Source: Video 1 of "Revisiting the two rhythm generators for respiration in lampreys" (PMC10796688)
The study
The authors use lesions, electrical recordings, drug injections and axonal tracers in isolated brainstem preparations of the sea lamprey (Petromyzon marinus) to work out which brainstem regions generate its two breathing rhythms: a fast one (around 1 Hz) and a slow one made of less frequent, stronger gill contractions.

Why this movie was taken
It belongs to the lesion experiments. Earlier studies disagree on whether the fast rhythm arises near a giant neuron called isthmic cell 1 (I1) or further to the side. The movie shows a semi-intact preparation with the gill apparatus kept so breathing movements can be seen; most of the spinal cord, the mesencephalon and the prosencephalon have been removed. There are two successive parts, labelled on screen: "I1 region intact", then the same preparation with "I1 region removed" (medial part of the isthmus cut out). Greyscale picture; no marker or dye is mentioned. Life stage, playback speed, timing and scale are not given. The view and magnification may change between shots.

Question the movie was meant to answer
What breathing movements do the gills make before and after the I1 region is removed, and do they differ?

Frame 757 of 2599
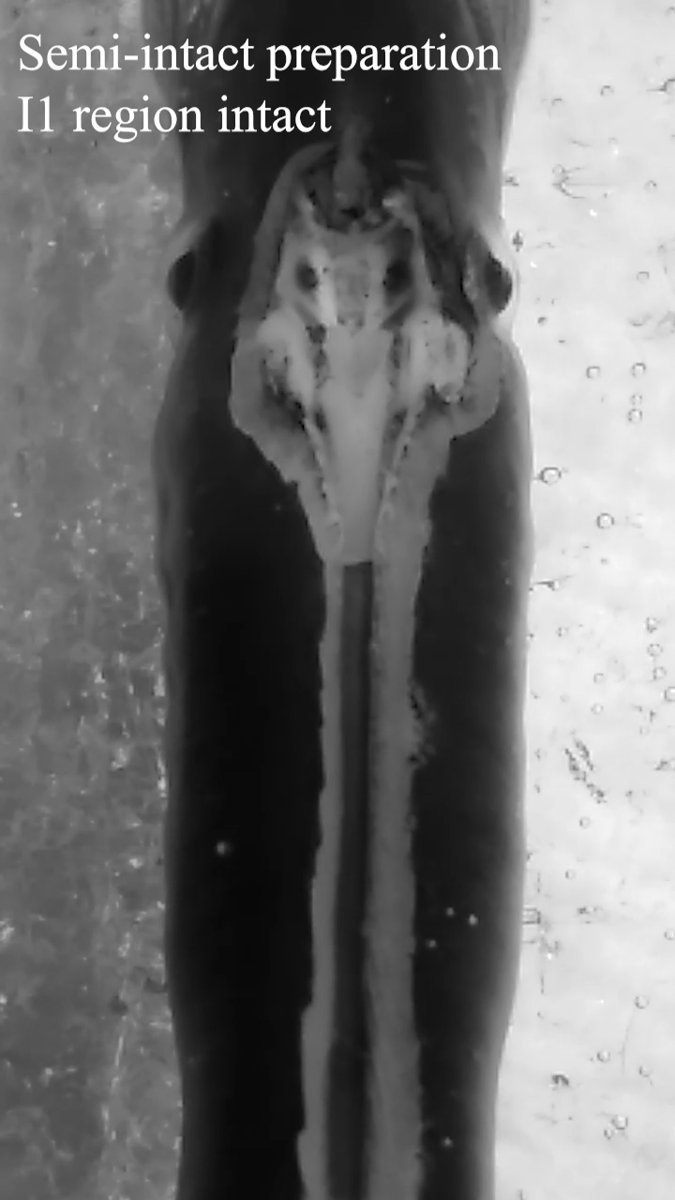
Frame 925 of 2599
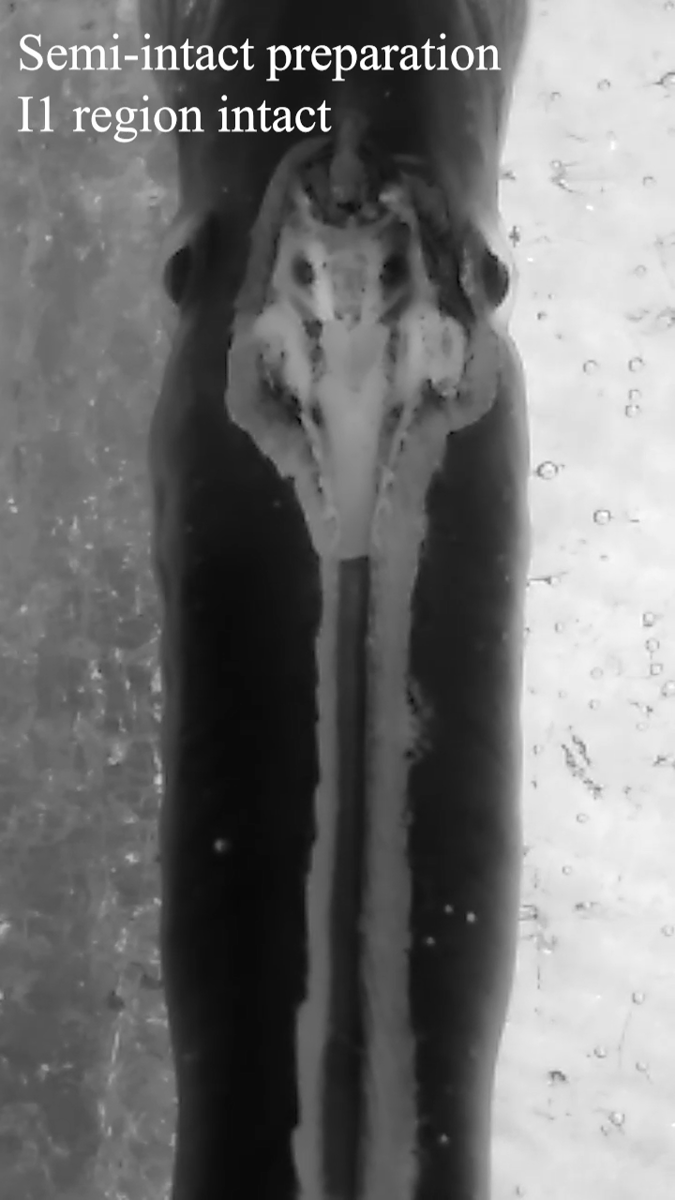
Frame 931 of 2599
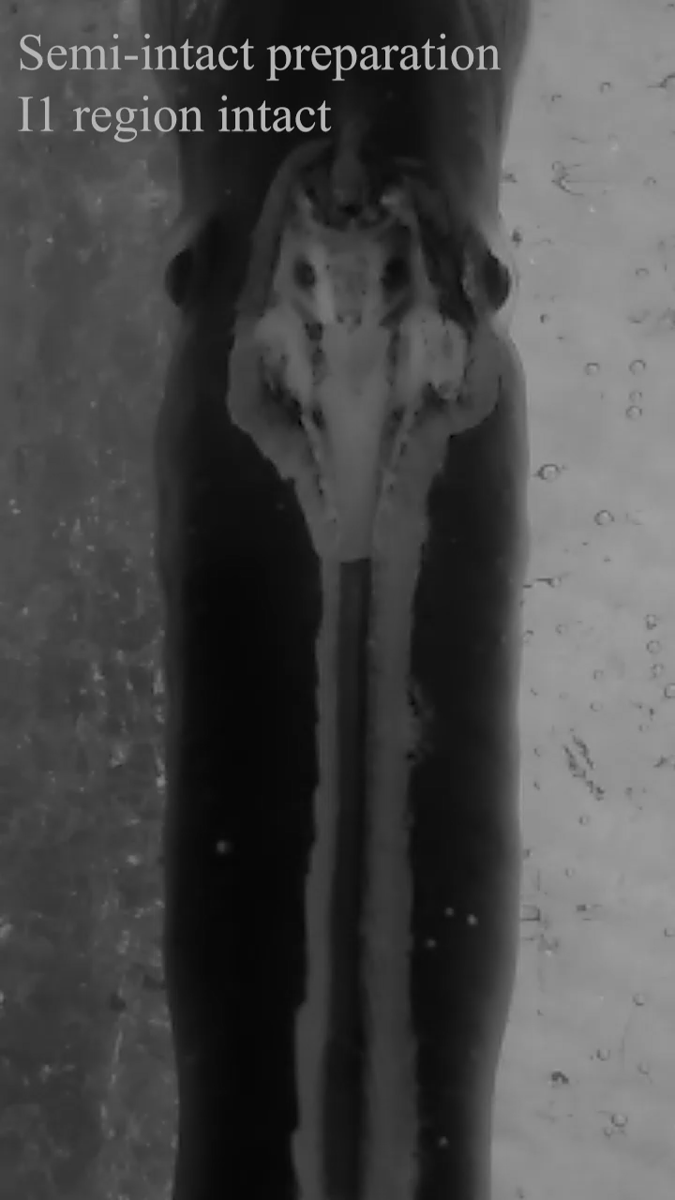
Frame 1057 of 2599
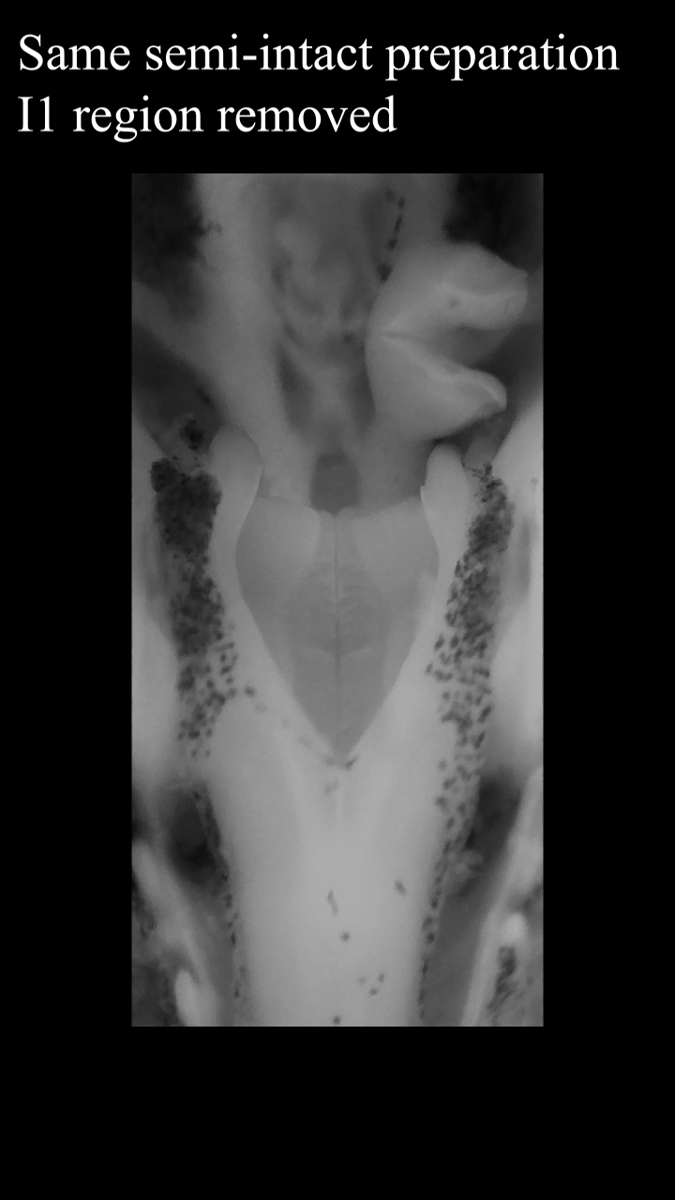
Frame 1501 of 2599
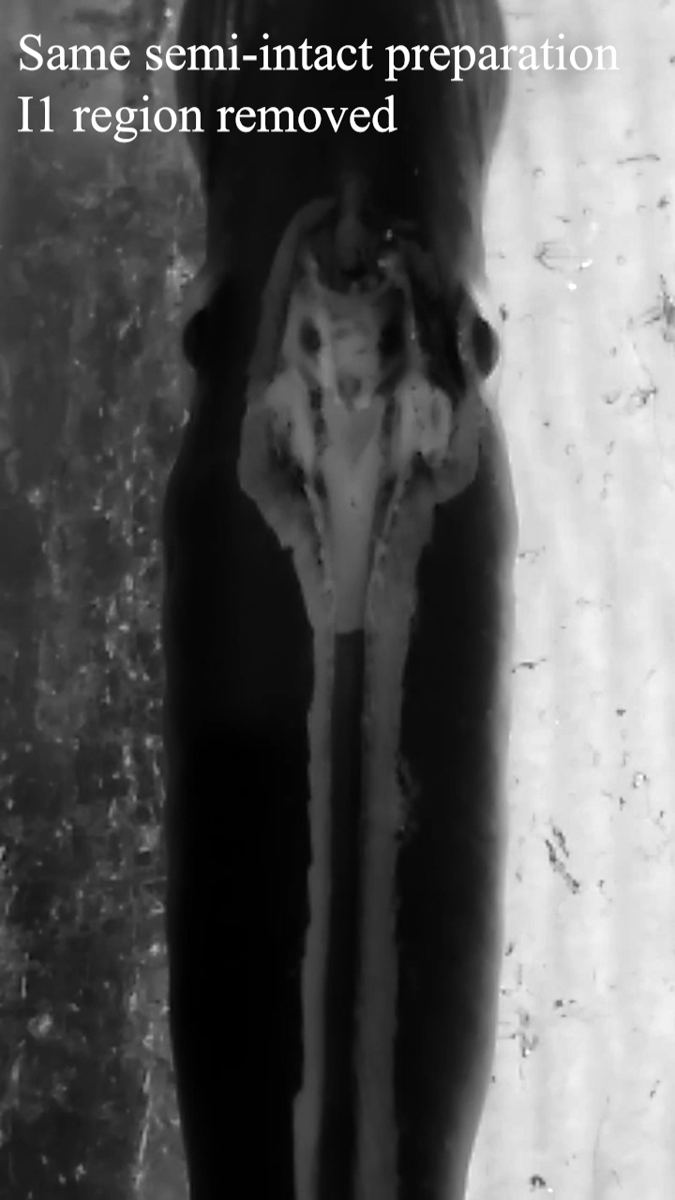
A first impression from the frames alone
Fast breathing stops after each strong event, and for longer without the medial isthmus. Seen: after the event at 561-586 the gills stay mostly expanded for about 40 frames, with at most one weak dip, before regular breaths return near 631. After the cluster at 2166-2201 they stay expanded for about 100 frames, until about 2306. In local fast cycles that is roughly 3-4 against 5-6, so the slower post-lesion rhythm explains part of the difference but probably not all. Inference: the slow circuit, or feedback from forceful gill compression, transiently silences the fast generator, and the isthmus normally helps it restart. The larger cluster after the cut, or surgical depression, could equally lengthen the pause. There is one event per condition.

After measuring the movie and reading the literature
Breathing pauses after strong gill contractions in lamprey
In one lamprey preparation, fast breathing stopped briefly after the single strong gill episode filmed before a brain cut and the single one filmed after it; the authors already report such pauses, and whether the cut made the second one longer cannot be tested with one episode each.

The test that would decide the reader's main idea cannot be run: the movie has one strong episode before the cut and one after, in one preparation. What follows concerns those two events.

Lampreys breathe with small, fast gill contractions interrupted by rarer, stronger ones. Fast breathing stops after both episodes (2 of 2). With the isthmus intact, the gill area stays on the widest and flattest stretch of the shot from 591 to 616; a weak breath appears at 621 and a full one at 631, a pause of 35-45 frames. After the cut, three strong contractions are followed by no breath from 2206 to 2301. Breathing returns at 2306, with both walls dipping, so the pause is 105 frames; the longest other gap is 55, or 70-75 at strict thresholds. My first filter missed the 2306 breath; a test that removes drift recovered it and found 74-100% of artificial breaths placed inside the pause. The field shifted by about 60 px then, but did not create the pause.

Whether the pause is longer in breaths depends on the yardstick. The lesioned cycle was 31.9 frames before the episode and 18.5 after it, giving 3.3 or 5.7 cycles. The intact value is 3-4, itself approximate because the intact rhythm is at the sampling limit.

The suppression is known. The authors state that slow episodes momentarily stop the fast rhythm, citing Martel et al. 2007, and label the pause on the film. Traces from intact brainstems without gills show it, read by eye: about 2.3-2.6 cycles in four of four Figure 12A episodes, 1.1 and 1.9 in Figure 12B, 1.2 in Figure 3C. Gill feedback is therefore not required, though the movie's pauses are longer than most traces, so it may contribute. In the one readable lesioned trace, Figure 2B, fast breathing returns after about 1.4 cycles, which argues against a general failure to restart. Mouse sighs are followed by a similar delay, even in slices.

I conclude that an ordinary, already reported suppression is seen. Its greater length after the cut could come from the three-contraction episode, the slower preparation or gill feedback. None was tested, and one single-burst pause in Figure 12A was as long as the double-burst ones, which counts against burst number. An isthmic restart role is not excluded; I give it about one in ten. Deciding it needs many episodes before and after the cut, matched for burst number.

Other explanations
1. Medial isthmus helps the fast generator restart. For: the longest gap of the lesioned part; cells dorsal to I1 project to the pTRG. Against: 1 event per condition, excess vanishes on pre-event cycles (3.3), 1 readable lesioned trace resumes promptly. ~12%.
2. Feedback from forceful gill compression. For: movie pauses exceed most gill-less traces. Against: gaps occur without gills, so not required. ~25% as a contributor to length; untested.
3. Hidden weak breaths through field movement and sampling. For: ~60 px displacement. Against: 74-100% of injected dips recovered, 0 found in 2206-2301; authors label a pause. ~7%.
4. Intact plateau is a sampling beat. Against: flattest of 76 windows and widest. <5%.
5. Surgical depression or elapsed time. For: slower rhythm after the cut. Against: breathing right after the pause is the faster 18.5-frame rhythm. ~20%; not testable here.

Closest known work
PMC10796688 (opened; source, nearest): same suppression stated, labelled and plotted; what is left as new is only an unreplicated pause-length difference around the cut. Martel et al. 2007: not opened, known only through citation. PMC4596094 (passages opened): lengthened interval after sighs in mouse preBötzinger slices and islands, attributed partly to refractoriness; different species and circuit. PMC10927604 (passages opened): post-sigh interval after cervical hemisection in rats; abstract says the immediate interval falls, while a figure legend reports no difference (p = 0.979) in one comparison; different lesion. PMC7363481 (abstract opening only): inhibition in sigh-eupnea coupling.

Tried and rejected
Raw right-edge position failed in the lesioned part through drift. First registration hit its search limit, redone. Median-filter dip detection failed across the pause (35% recovery of weak dips) and wrongly cast doubt on the 2306 breath; replaced by a check. Frequency analysis failed at the sampling limit. In-between frames are not stored. Searches 15, 16, 18, 19, 21, 36, 37 returned no other lamprey respiration study of this pause; Martel and Cinelli papers did not appear, so absence in print is not established.

